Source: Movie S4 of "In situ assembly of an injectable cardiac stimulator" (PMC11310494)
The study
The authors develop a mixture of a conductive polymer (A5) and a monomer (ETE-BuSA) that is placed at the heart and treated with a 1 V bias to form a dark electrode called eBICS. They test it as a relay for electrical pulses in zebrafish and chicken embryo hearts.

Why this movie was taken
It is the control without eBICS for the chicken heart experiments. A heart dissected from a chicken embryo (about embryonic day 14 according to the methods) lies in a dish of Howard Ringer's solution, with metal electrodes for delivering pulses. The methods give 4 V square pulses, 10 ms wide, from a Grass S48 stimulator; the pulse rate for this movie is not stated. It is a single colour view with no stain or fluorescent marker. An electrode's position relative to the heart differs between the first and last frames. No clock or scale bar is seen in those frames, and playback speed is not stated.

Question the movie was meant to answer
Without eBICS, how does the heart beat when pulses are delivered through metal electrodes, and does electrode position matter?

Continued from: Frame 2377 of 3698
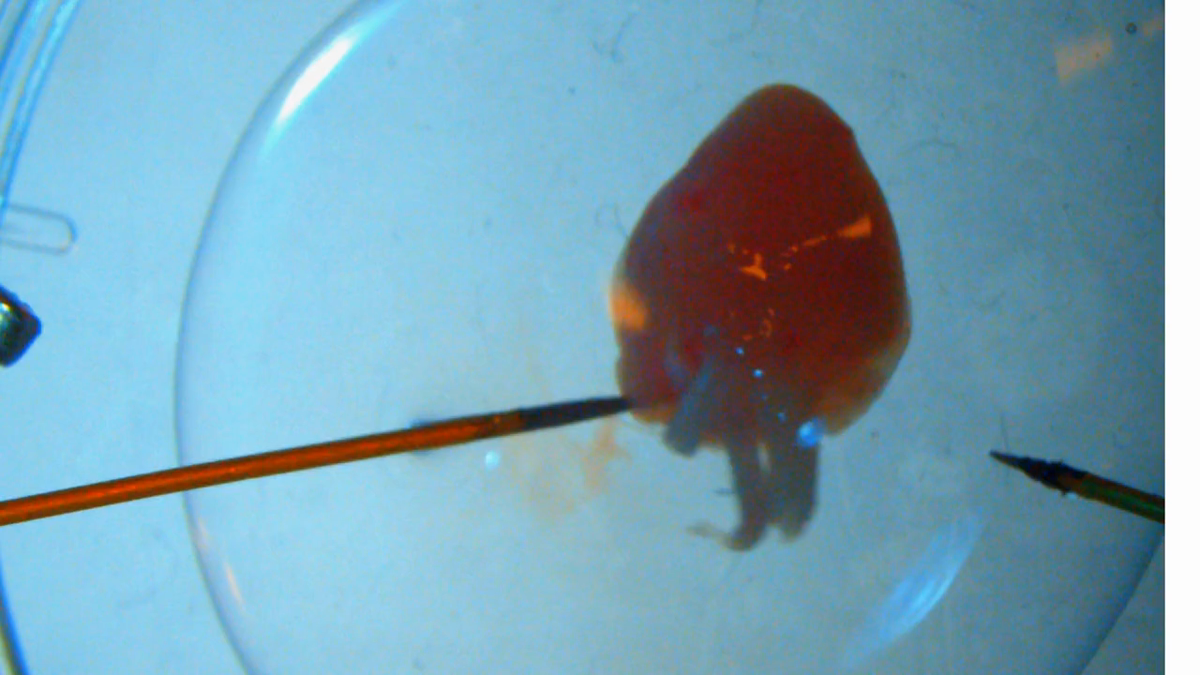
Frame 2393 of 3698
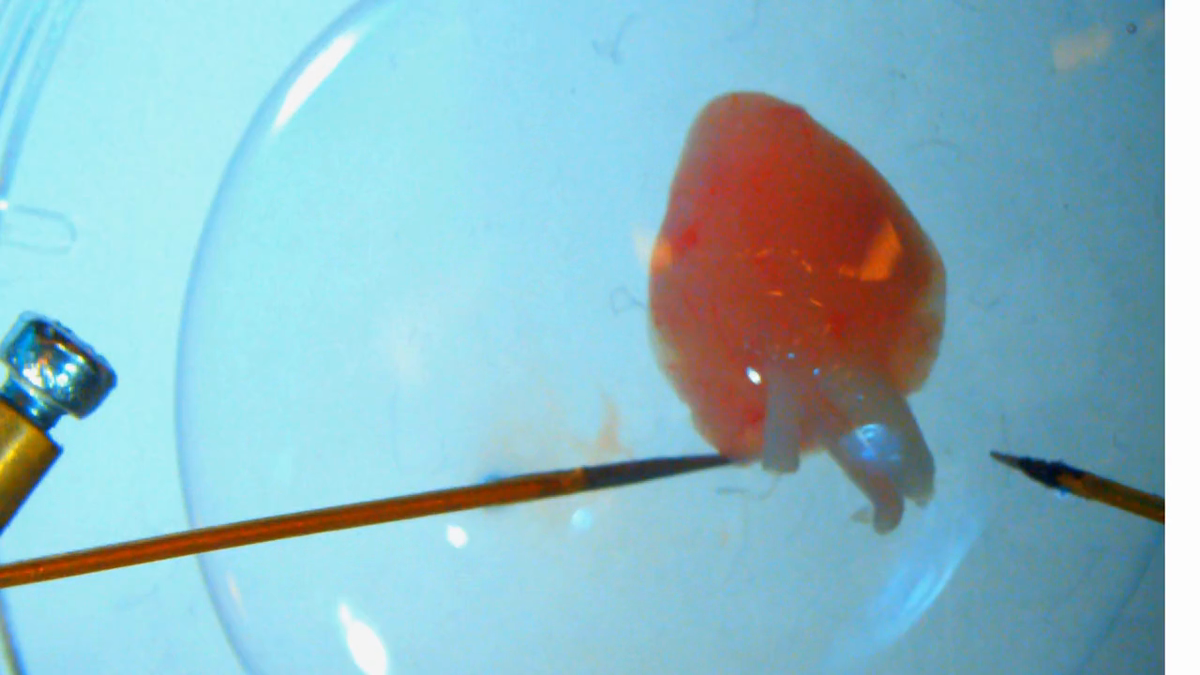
The heart is still being turned passively, and no separate beat is visible. As the electrode slides along the basal wall toward the narrow artery stump, it pushes the base ahead of it: the stumps swing toward the other electrode while the apex swings the opposite way. Most of the turn is over quickly. The heart then holds nearly the same outline and pose while only the lighting brightens, so the paler muscle is not a change in blood content.

The angular outline seen under the pressing tip is gone once the organ has turned, as expected if tilt or indentation produced it.

The tip now rests against, or just under, the basal edge beside the narrow stump, probably touching atrial or basal ventricular muscle. The base also lies closer to the second electrode, so more of any pulse could probably cross excitable tissue there. With no stimulation symbol, capture at this position remains untested.

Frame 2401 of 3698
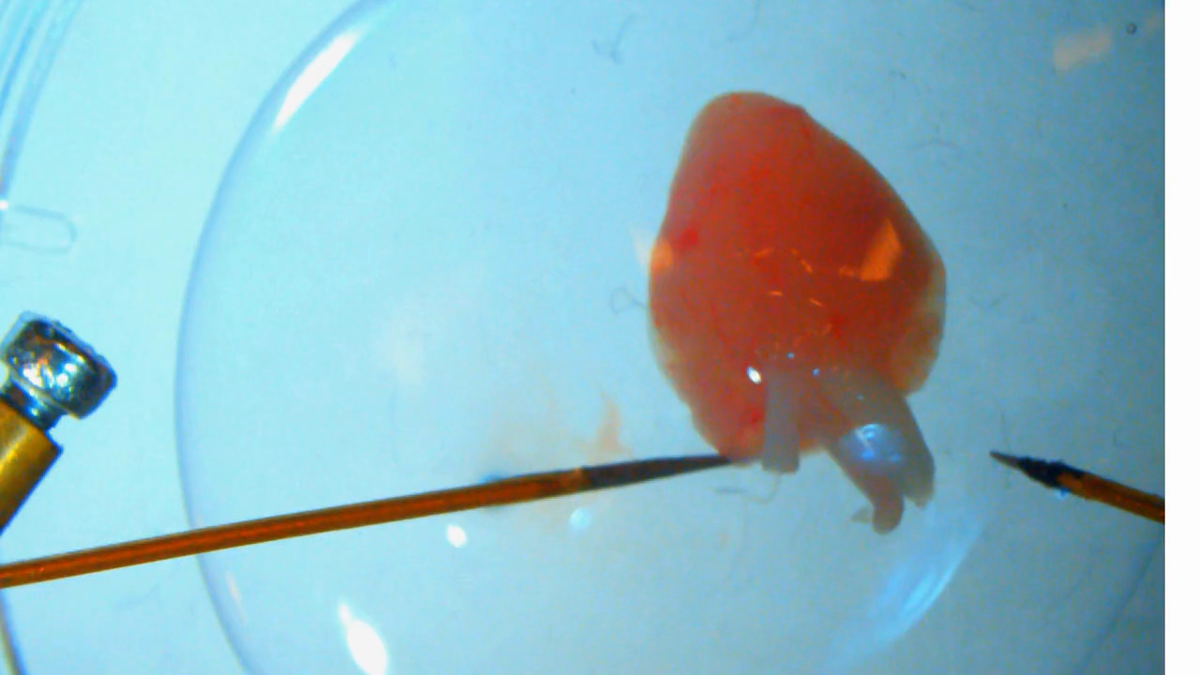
The heart rests in its new pose, with no visible beat. The ventricular outline, apex and artery stumps match the previous view, and both electrodes are still. The slightly paler muscle again follows brighter lighting. The tissue does not spring back now that the push has stopped, which fits an unanchored organ that stays where it is left, although the tip may also be holding it.

The myocytes are probably between beats, their membranes held near resting potential by potassium currents and their cytosolic calcium low. Contact at the basal edge provokes no visible contraction here, so stretch or touch alone is not obviously triggering ectopic beats. The interval is only eight frames, however, and could fall entirely within one of the long pauses suggested earlier. This still pose is a useful reference for judging the next contraction, but with no stimulation symbol, capture at this site remains untested.

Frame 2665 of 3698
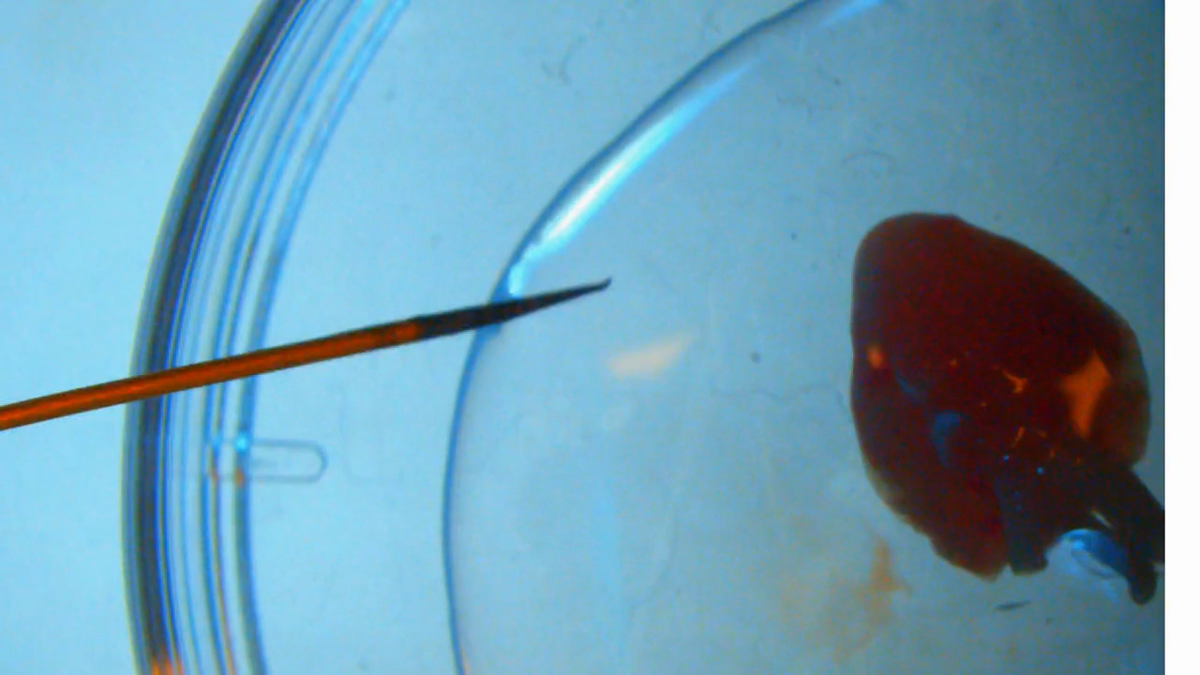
The heart makes no beat while the electrode touches its basal edge, and then it is carried passively as the dish is moved. The ventricles, apex and artery stumps hold their resting pose for about 150 frames, closely enough followed that a beat like the earlier ones would have shown. This fits myocytes in diastole. Contact at this site therefore does not start a run like the one seen with the tip near the apex. The silence is no longer than some spontaneous pauses before any contact, so it does not show that the tip suppressed beating either.

The dish then slides and turns, taking the heart away from the tip along with the leaked, probably blood-derived material. Most of the organ's rotation and partial return follows the dish. Small changes at the stumps during this movement could be fluid drag, a small roll or a weak beat.

The heart keeps its general shape and pose after the tip is gone, so the electrode was not holding it in place. The stumps darken along with the muscle, which points to lighting rather than a blood change. Contact has ended without a marked pulse, leaving capture at the basal site untested.

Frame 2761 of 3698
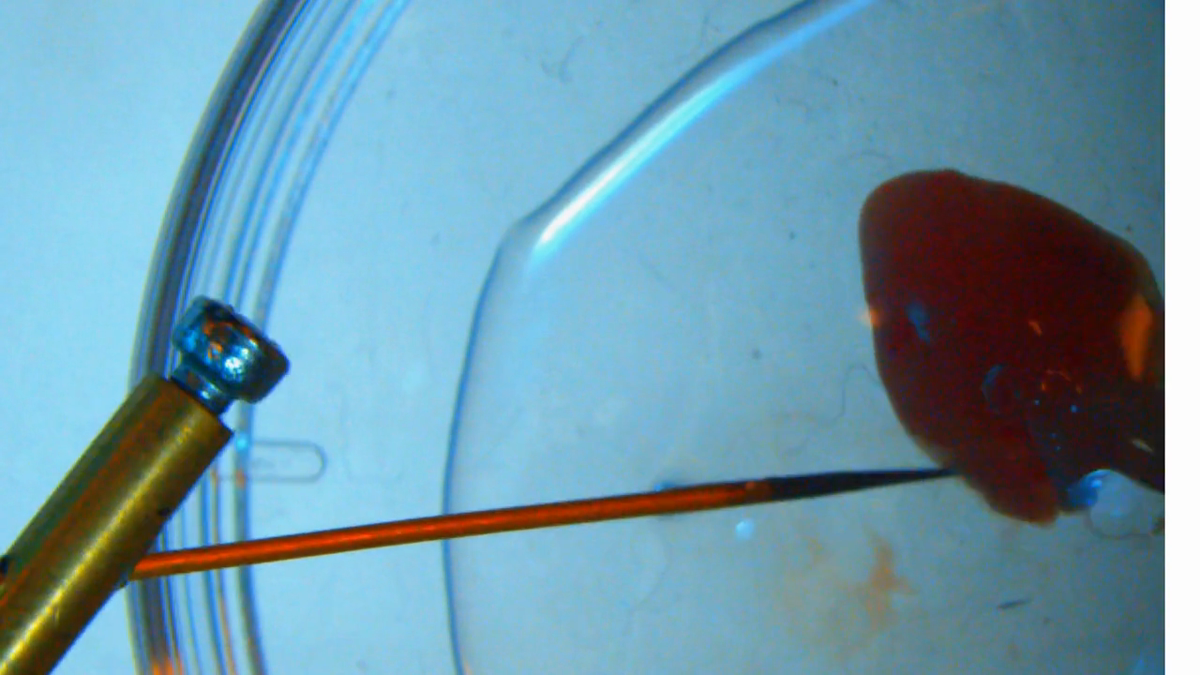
The heart is pushed passively, but between pushes it probably beats once. With the dish still, the electrode returns after leaving the view and its tip meets the basal edge, sliding the heart in the direction of its apex; the heart stays in its new place when the tip draws away, as unanchored tissue should. The tip then touches the basal flank and withdraws.

Near frame 2724, with the tip clear of the tissue, the ventricles narrow on both sides, the artery stumps swing, and the surface highlights break up as in the earlier beats. Within about 14 frames the heart is back in the pose it held before. Because nothing is pushing it and the change reverses, a contraction explains this better than settling. The touch just before may have triggered it, or the pacemaker may have fired by coincidence.

The electrode waits beside the artery stumps, then presses on the basal flank again. The tip probably touches atrial or basal ventricular myocytes, which should receive more current from any pulse. The other electrode lies out of view, so the current path is unknown, and with no stimulation symbol, capture here remains untested.

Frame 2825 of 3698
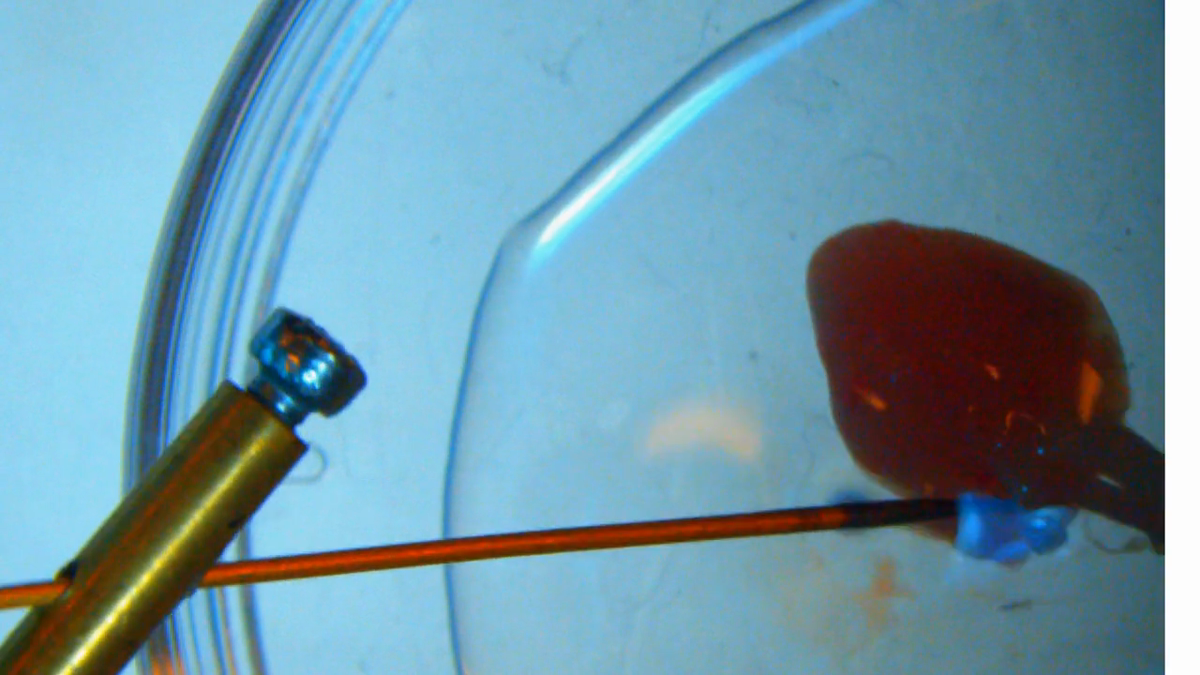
The heart is dragged and turned passively, with no beat that can be told apart from the handling. The experimenter withdraws the tip from the basal flank, leaving the heart in place, then passes it alongside the artery stumps. The organ is next drawn toward the electrode's shaft and pivoted, with the dark tip visible over its base. It holds this pose while the tip backs off slightly, then swings its stumps the other way as the tip works along the basal edge. The ventricular outline and the spacing of the stumps change with each turn, which fits rolling of a soft, unanchored organ better than shortening of its myocytes.

During the brief pause the ventricles keep their shape, so the muscle was probably in diastole, and this handling did not obviously trigger ectopic beats, though short ones could be missed.

The tip ends at the basal edge beside the stumps, probably near atrial or basal ventricular muscle. With no stimulation symbol and the second electrode out of view, capture there remains untested.

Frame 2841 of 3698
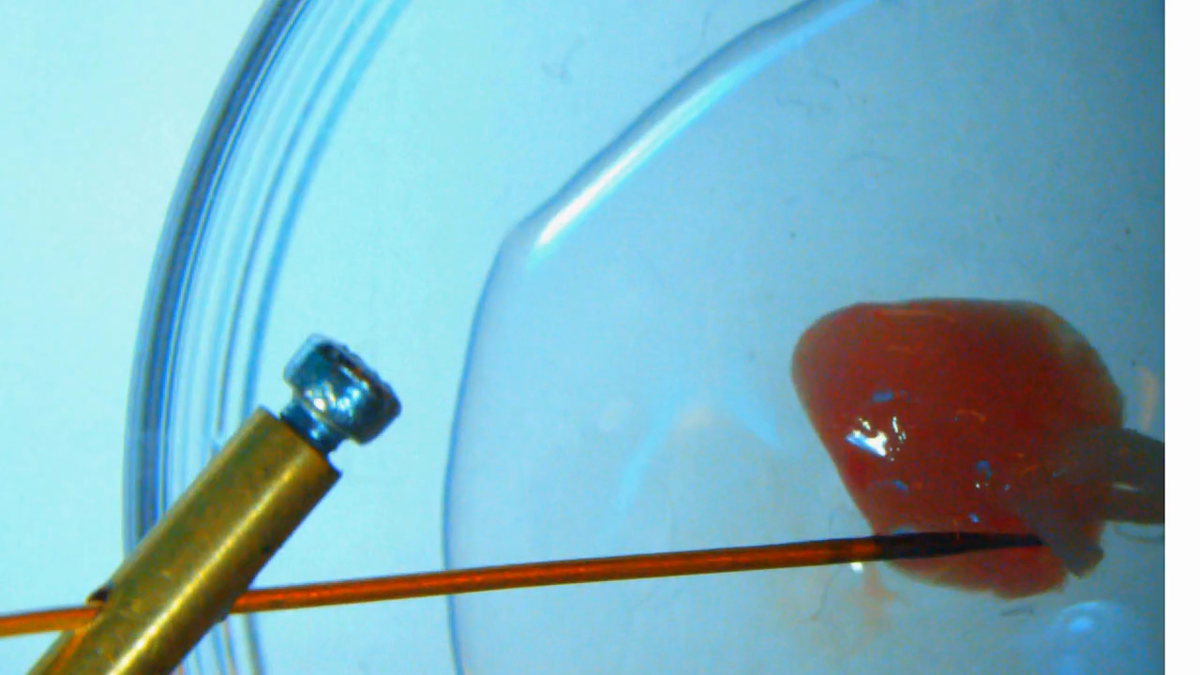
The heart is handled, then probably starts a contraction of its own. As the electrode advances and shifts across the basal edge, the ventricles move with it, and the base ends up extending past the shaft with a second artery stump exposed beside the tip. Most of this happens quickly.

Once the electrode is nearly still, the far flank flattens, the edge near the apex draws in, and a bright glint appears where the ventricular surface has changed its tilt. The push is over, so shortening of the myocytes explains this better than settling of soft tissue, although some roll after handling could add to it. Irritation by the tip or the heart's own pacemaker could be the trigger; no stimulation symbol shows.

The tip and distal shaft now cross the base near the stump roots rather than only meeting its edge, so more myocytes, probably atrial or basal ventricular, may lie close to the metal. This could help a pulse reach threshold if the contact is real, but the shaft may simply pass above the tissue. The second electrode is out of view. The paler muscle again follows brighter lighting.

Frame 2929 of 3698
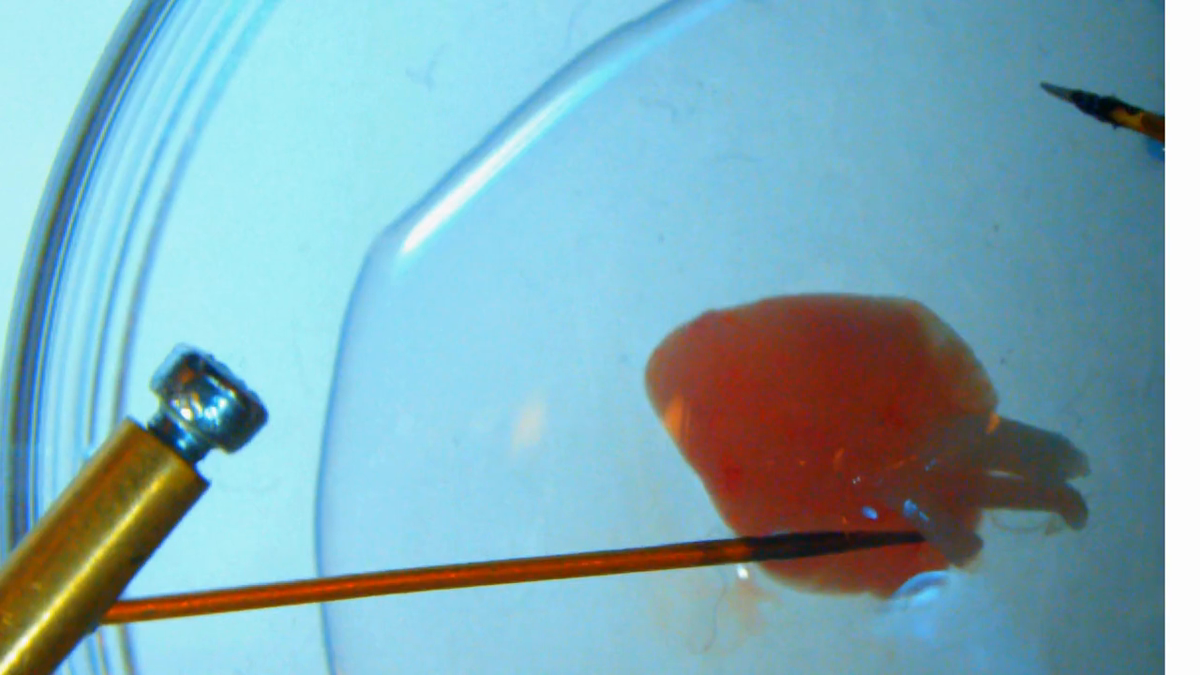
The heart relaxes from one contraction and completes another about 50 frames later, with no stimulation symbol showing. From the flattened pose, the ventricles lengthen toward the apex and the far flank rounds out by about frame 2857, while the electrode stays almost still. They rest for some 30 frames. Near 2892 the flank flattens and the edge near the apex draws in exactly as before, and by about 2906 the heart is at rest again. The repeat, with full recovery each time and no push, marks both as beats.

A gap of about 50 frames is short compared with the average of about 200 before any contact, and similar to the run seen with the tip near the apex. Irritation by the tip is therefore a reasonable trigger, but a short pacemaker burst or unmarked pulses cannot be excluded.

Later, the heart, dish and electrode move together as the field of view shifts, so this is not tissue motion. The shift reveals both stumps and the second electrode, lying free in the Ringer's solution well beyond the base. The heart therefore has probably one contacting electrode and one distant one. Current could enter basal muscle at the near tip, though much would still bypass the ventricles. No pulse has been marked here yet.

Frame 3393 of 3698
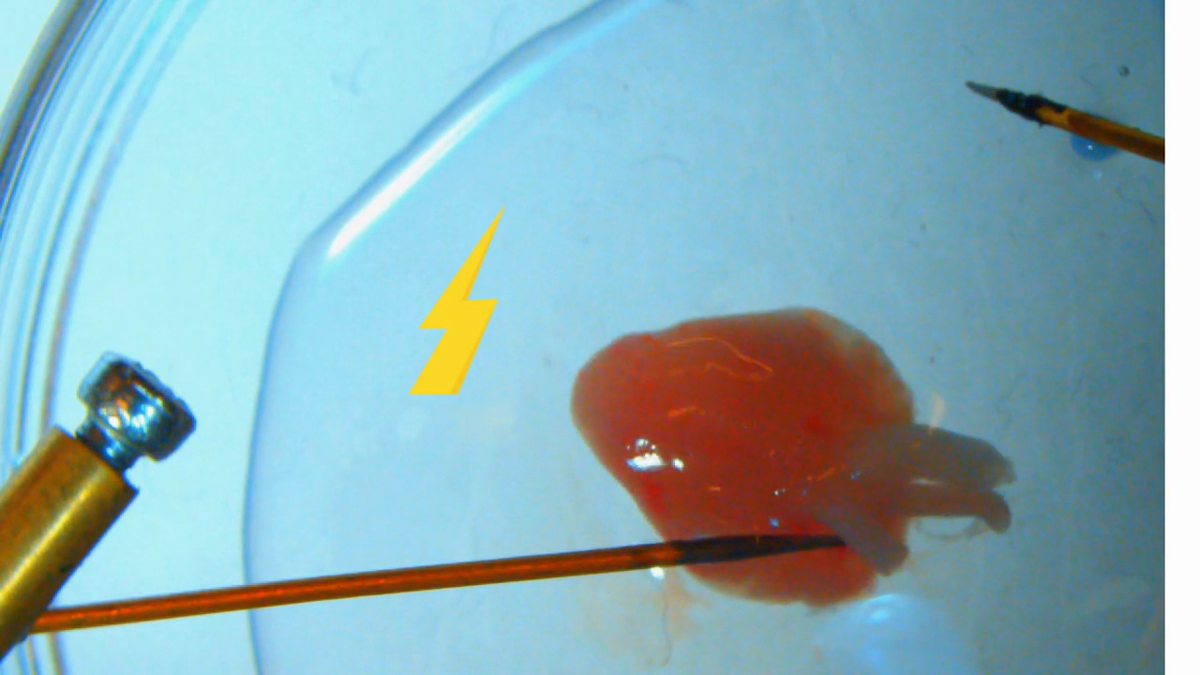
With the electrode across its base, the heart changes from quiet to rapid, repeated beating as the authors' stimulation symbol appears. It lies still for about 90 frames beforehand. The first contraction is under way near frame 3067, within a few frames of the symbol, and about 13 contractions follow one another by frame 3361, with another starting now. The mean gap is about 24 frames, roughly eight or nine times shorter than the average spontaneous gap earlier. Both electrodes are still, so handling does not explain it.

In each contraction the far flank and the edge near the apex draw in and a glint appears on the ventricle; between them the heart returns to its resting outline. These are separate twitches with full relaxation, as expected of cardiac muscle, whose long refractory period resists tetanus.

Pulses have probably brought atrial or basal ventricular myocytes at the touching tip to threshold, with gap junctions carrying excitation onward. The same kind of marked stimulation gave only one beat when neither tip touched, so contact probably lets enough current reach the tissue. The individual pulses are not visible and the gaps vary, so one-to-one capture is not shown. Tip irritation alone is unlikely, since the tip was already in place during the quiet period.

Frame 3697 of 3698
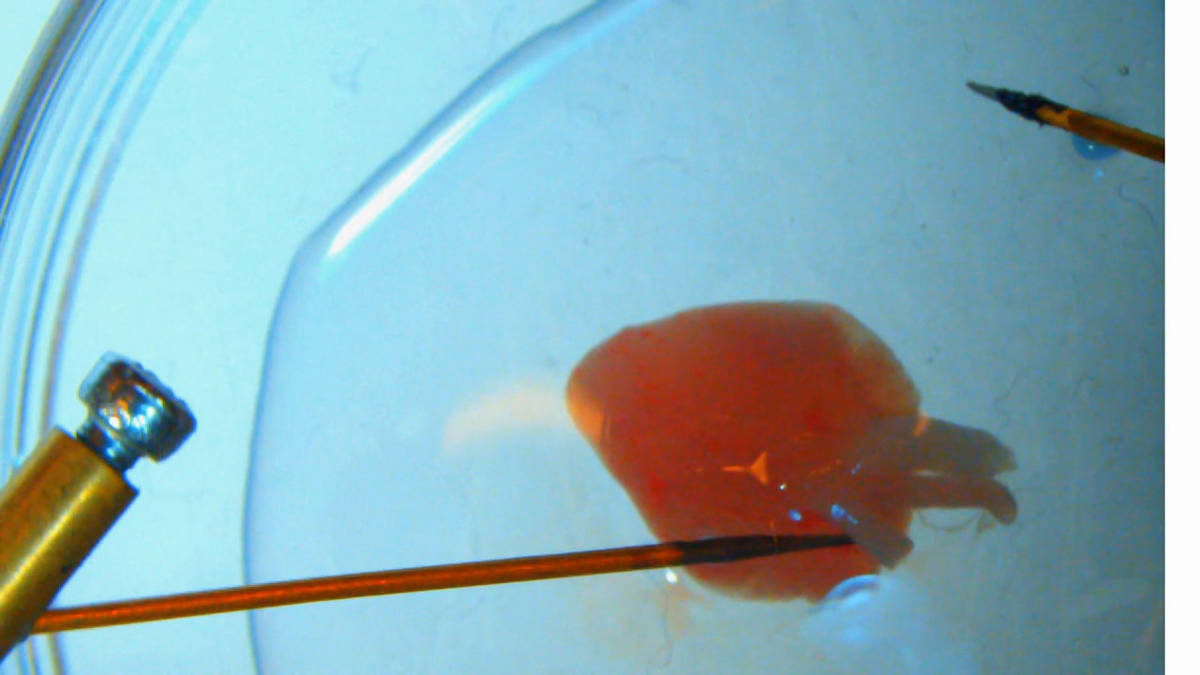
The heart goes on beating for a while after the symbol disappears, then falls quiet. Contractions near frames 3396 and 3424 still lie under the symbol, which goes off near 3450. Four more follow without it, near 3459, 3487, 3529 and 3564. The gaps lengthen to about 30–40 frames, compared with about 20 at the start of the run. No beat occurs in the last 130 frames or so, and both electrodes stay still.

The extra beats may mean that the pulses stopped later than the symbol suggests. They could also be the heart's own afterbeats: rapid pacing can leave myocytes loaded with calcium and trigger extra beats. The final quiet could include suppression of pacemaker tissue by the fast run, but it is no longer than some spontaneous pauses before any contact.

Between beats and at the end, the ventricles return to nearly the outline they had before stimulation. The muscle therefore relaxes fully, with no sign of lasting contracture. The myocytes are probably in diastole at the close. Rapid beating that starts with stimulation and dies away after it fits capture through the touching electrode, but without visible pulses the match between pulse and beat stays unproven.

